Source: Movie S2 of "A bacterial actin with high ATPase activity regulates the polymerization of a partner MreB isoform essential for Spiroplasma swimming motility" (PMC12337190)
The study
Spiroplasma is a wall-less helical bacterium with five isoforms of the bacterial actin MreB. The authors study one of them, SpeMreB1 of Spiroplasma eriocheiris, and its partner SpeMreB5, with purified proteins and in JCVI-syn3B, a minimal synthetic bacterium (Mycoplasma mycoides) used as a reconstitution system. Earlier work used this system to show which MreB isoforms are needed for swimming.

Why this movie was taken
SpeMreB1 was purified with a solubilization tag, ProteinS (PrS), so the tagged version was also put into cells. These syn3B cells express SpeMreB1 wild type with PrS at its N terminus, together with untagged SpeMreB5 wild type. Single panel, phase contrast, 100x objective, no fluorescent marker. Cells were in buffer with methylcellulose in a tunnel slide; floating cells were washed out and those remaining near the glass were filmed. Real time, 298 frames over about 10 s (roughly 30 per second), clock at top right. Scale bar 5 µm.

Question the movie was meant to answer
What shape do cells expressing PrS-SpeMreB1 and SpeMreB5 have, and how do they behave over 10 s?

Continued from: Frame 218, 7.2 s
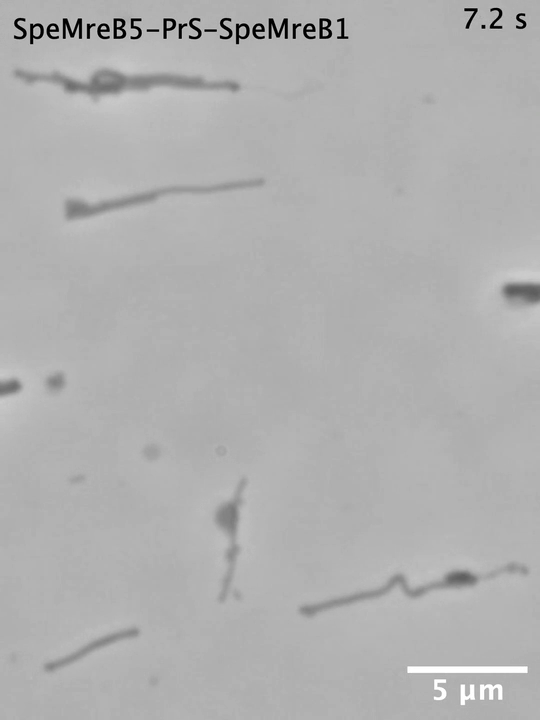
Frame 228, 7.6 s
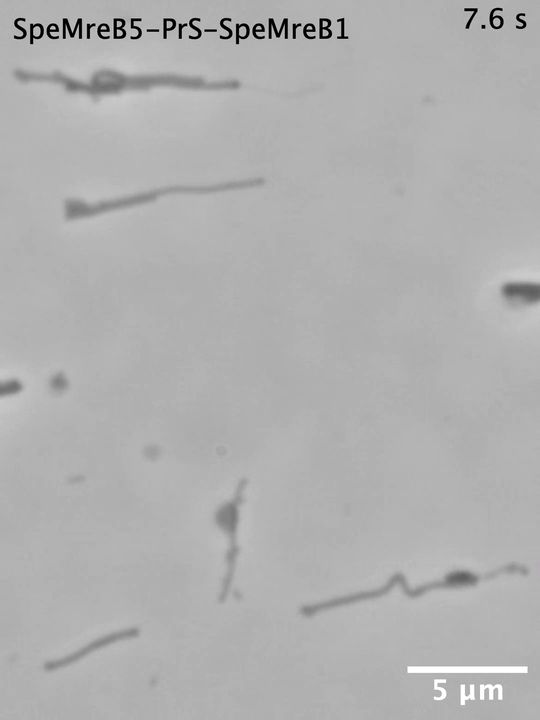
The looped cell's arm keeps its straightened form, and its bead comes close to the free end at about 7.4 s before drawing back by roughly 0.2 µm. The step at 6.9 s was therefore not the start of repeated bending, and the other cells still neither swim nor pass a bend up to 7.6 s. The tip at the looped cell's opposite end returns to its former line, and the round body near the field edge moves back from its neighbour by roughly 0.13 µm, again fitting thermal rocking on a tether.

The cells' shape may be more informative than their stillness. Spiroplasma helices are known to repeat roughly every 0.7 µm, so the 4 µm curved rod would carry about five turns at that pitch, yet it shows only one shallow S-shaped bend. Adhesion can stop swimming, but it would more likely flatten a helix into a wave than erase it, unless flow had also pulled the cell straight. The MreB pair is therefore probably not imposing a regular helix here, perhaps because PrS disturbs filament curvature or pairing. Labelling MreB1's relative MreB4 had a comparable effect: with mCherry fused to it, syn3B cells lost conspicuous helicity and did not move (PMC9710875). A very shallow helix could still escape phase contrast.

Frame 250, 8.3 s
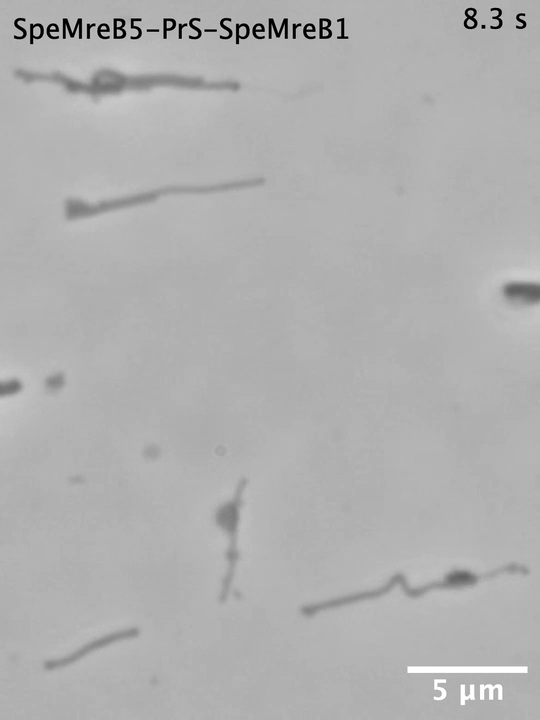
The cells still neither swim nor pass a bend along a filament up to 8.3 s, and the kink, curved rod and large swollen bodies are unchanged, as is the looped cell's straightened arm. The mobile bead on the upright cell slides about 0.3 µm away from the swollen body and comes level with the bead on the opposite side, so the pair looks compact instead of oblique. The bead on the looped cell's arm hovers a few tenths of a micrometre from the free end.

The round body near the field edge moves back toward its neighbour by about 0.1 µm and changes outline, as if tilting. Its excursions run almost entirely along one line, about 50 nm r.m.s. along it and 10 nm across, so its tether resembles a hinge more than a free leash. If thermal motion accounts for them, the stiffness along that line is only about 2 pN per µm. Even a steady pull of a few tenths of a piconewton should then hold it off to one side, yet it keeps reversing. No such steady force is evident on this body, but it is not a filament and may lack MreB, so it cannot speak for the elongated cells.

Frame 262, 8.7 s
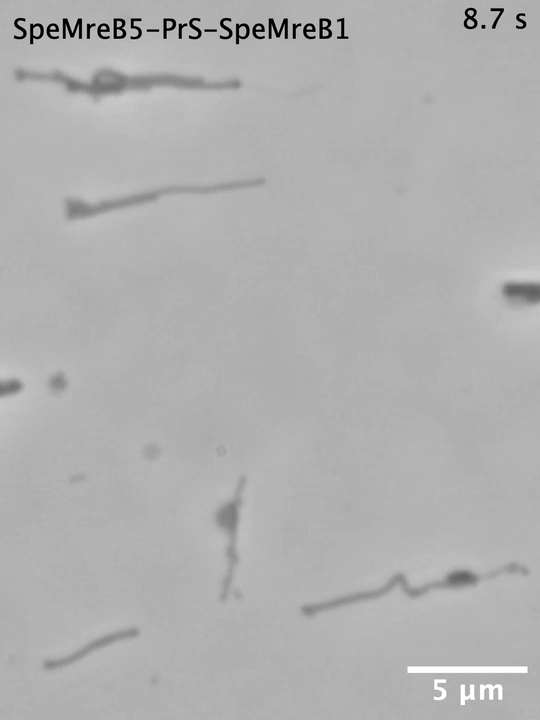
The bead on the looped cell's arm slides the last 0.3 µm to the free end at about 8.5 s and merges with the terminal knob's outline, having covered about 1 µm since it began to move. A random walk with steps like those it has taken would typically carry it about 0.6 µm in that time, so an active drive is not needed. The cells still neither swim nor pass a bend along their length up to 8.7 s, and the kink and curved rod are unchanged. The round body shifts about 0.1 µm away from its neighbour and the tiny rod tilts slightly. These bodies do not move together, which fits independent thermal motion better than fluid flow or stage drift.

Four of the five long cells lie within roughly 30° of one another, with only the upright one across them. With so few cells this may be chance, but the wash could have aligned them as they stuck. In related work, syn3B cells with MreB4 and MreB5, stuck by their poles and stretched by flow, still moved (PMC13310577). Flow could therefore help explain the straightness here, whereas attachment at the ends alone should not abolish movement.

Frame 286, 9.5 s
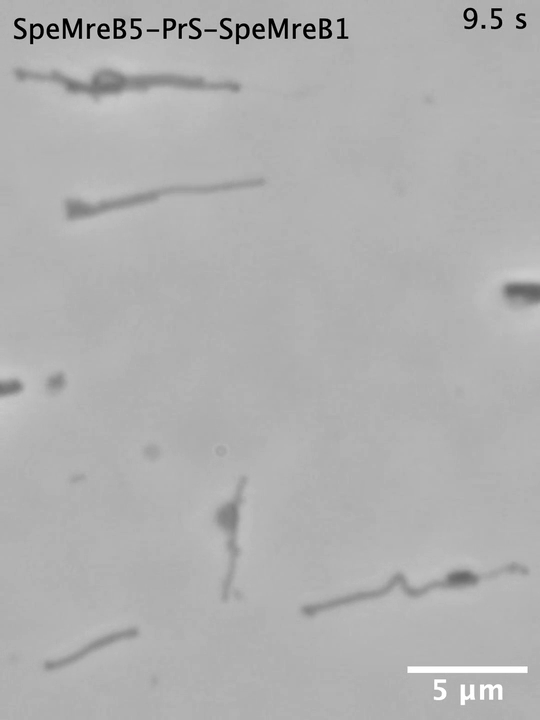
The cells still neither swim nor pass a bend along their length up to 9.5 s, and the kink, curved rod and large swollen bodies are unchanged. On the upright cell the bead that had been the quieter one slides about 0.4 µm toward the swollen body by 9.0 s, while its partner on the other side stays in place until it too shifts slightly the same way after 9.2 s. The beads therefore move independently, with no wave in the strand to carry them. On the looped cell's arm the bead stays at the free end and the arm stays straight.

The looped cell's opposite tip dips again by about 0.1 µm near 9.5 s, as it has done briefly many times since the first second. Half a micrometre behind the tip the filament moves by no more than about 30 nm, and the thread beyond it keeps its shape. This is more like a terminal knob rocking between two positions than a free end being bent, so it says little about MreB force either way. With almost the whole movie seen, these cells are elongated, irregularly shaped and not visibly helical or motile. Whether PrS is responsible still requires an untagged control.

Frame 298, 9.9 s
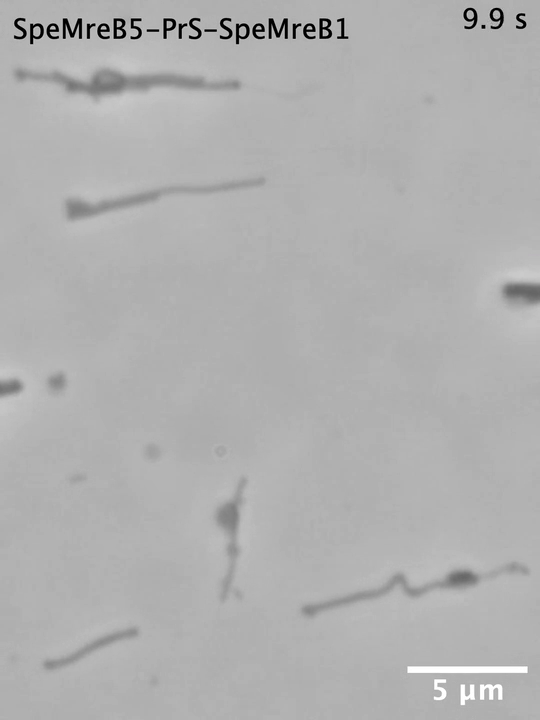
The cells end the movie elongated, irregular, and neither swimming nor passing a bend along their length. The looped cell's tip, which had dipped by about 0.1 µm at 9.5 s, is back in its former line. On the upright cell the bead that had approached the swollen body slides back by about 0.15 µm, and the bead on the looped cell's arm remains at its free end. Small bodies on the membrane thus keep moving while the filaments beneath them hold still.

Over 10 s the kink and curved rod kept their form, and the only lasting change in a filament was the straightening of the looped cell's arm, so the cells show shape without visible motility. Probably MreB filaments brace the membrane. Since MreB5 alone did not reshape syn3B in an earlier survey (PMC9710875), PrS-MreB1 probably still helps to elongate the cells, while the tagged pair fails to produce a regular helix or changes in handedness. Adhesion could still hide weak force. Cells with untagged MreB1 plus MreB5, filmed the same way, would help separate the tag's effect from attachment.

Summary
Syn3B has no cell wall and is normally roughly spherical. Spiroplasma MreBs are thought to form filaments under the membrane that can hold such a cell elongated. Swimming probably also needs two isoforms acting together to change the cell's helicity. Here the PrS-SpeMreB1 and SpeMreB5 cells were already filaments about 4 to 10 µm long at 0.0 s, irregular and without an even helix, several with swollen bodies. None swam or passed a bend along its length by 9.9 s. The kinked cell kept its bend, and the short curved rod kept its curvature and orientation.

Movement was confined to small or loose parts. A bead on the looped cell's free arm slid about 1 µm to the arm's end between about 3.1 and 8.5 s, with pauses and reversals. At about 6.9 s that arm straightened by 0.1 to 0.13 µm in one step, the only lasting change in a filament. Two beads on opposite sides of the upright cell's strand slid back and forth independently, one of them by 0.7 µm within the first 0.3 s. A tiny rod swung and returned near 2.6 s, a round body rocked by 0.1 to 0.2 µm throughout, and the looped cell's other tip dipped repeatedly by about 0.1 µm. These motions look thermal, and the arm's step looks like release of an attachment. MreB probably braces the membrane, but adhesion, and perhaps flow during washing, may also hold or stretch the cells.

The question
The cells are elongated, unevenly thick filaments, some kinked or swollen, without a visible regular helix, and they show no swimming or active bending over 10 s. For these few cells the movie answers the descriptive question clearly: the 0.0 s frame shows the shapes, and comparison with 2.5, 4.7, 7.2 and 9.9 s shows the main filaments unchanged apart from the looped cell's arm.

It answers only partly what the MreB pair can do. The paper's Movie S1 helps: cells without MreB are round, several cells with the untagged pair are wavy or helical and keep changing shape over 10 s, and cells with MreB5 and MreB1 E275R are thin filaments that mostly stay still, much like the cells here. Two PrS effects would fit: the tag leaves elongation largely intact, and it impairs helix formation and force. In related work, syn3B cells attached by their poles and stretched by flow still moved (PMC13310577), so attachment at a few points is a weak explanation for complete stillness. Still, the two movies are separate samples with few cells, some untagged cells also stay still, and cells here may be held along more of their length. A very shallow helix could escape phase contrast.

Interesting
1. One cell holds a sharp kink, about 1 µm across, for 10 s. MreB may be locked in a bent arrangement, or glass may pin the cell on both sides. I am unsure which. Releasing the cell with flow or an optical trap would test this: a kink that survives release is internally held.

2. Small beads slide along otherwise still filaments, and on the upright cell two beads on opposite sides pass without merging. They are probably blebs or vesicles diffusing in fluid membrane over a fixed core; that they slide is clear, what they are is a guess. A membrane dye with labelled MreB would show whether they contain MreB, and depleting ATP would show whether the sliding is thermal.

3. The looped cell's arm straightens in one step at 6.9 s, after its bead has slid past the bent stretch. A point attachment probably let go, perhaps disturbed by the bead, though the order of events in one cell cannot show cause. Imaging contact with the glass during filming would decide, and would also show how much of each filament is free to bend.

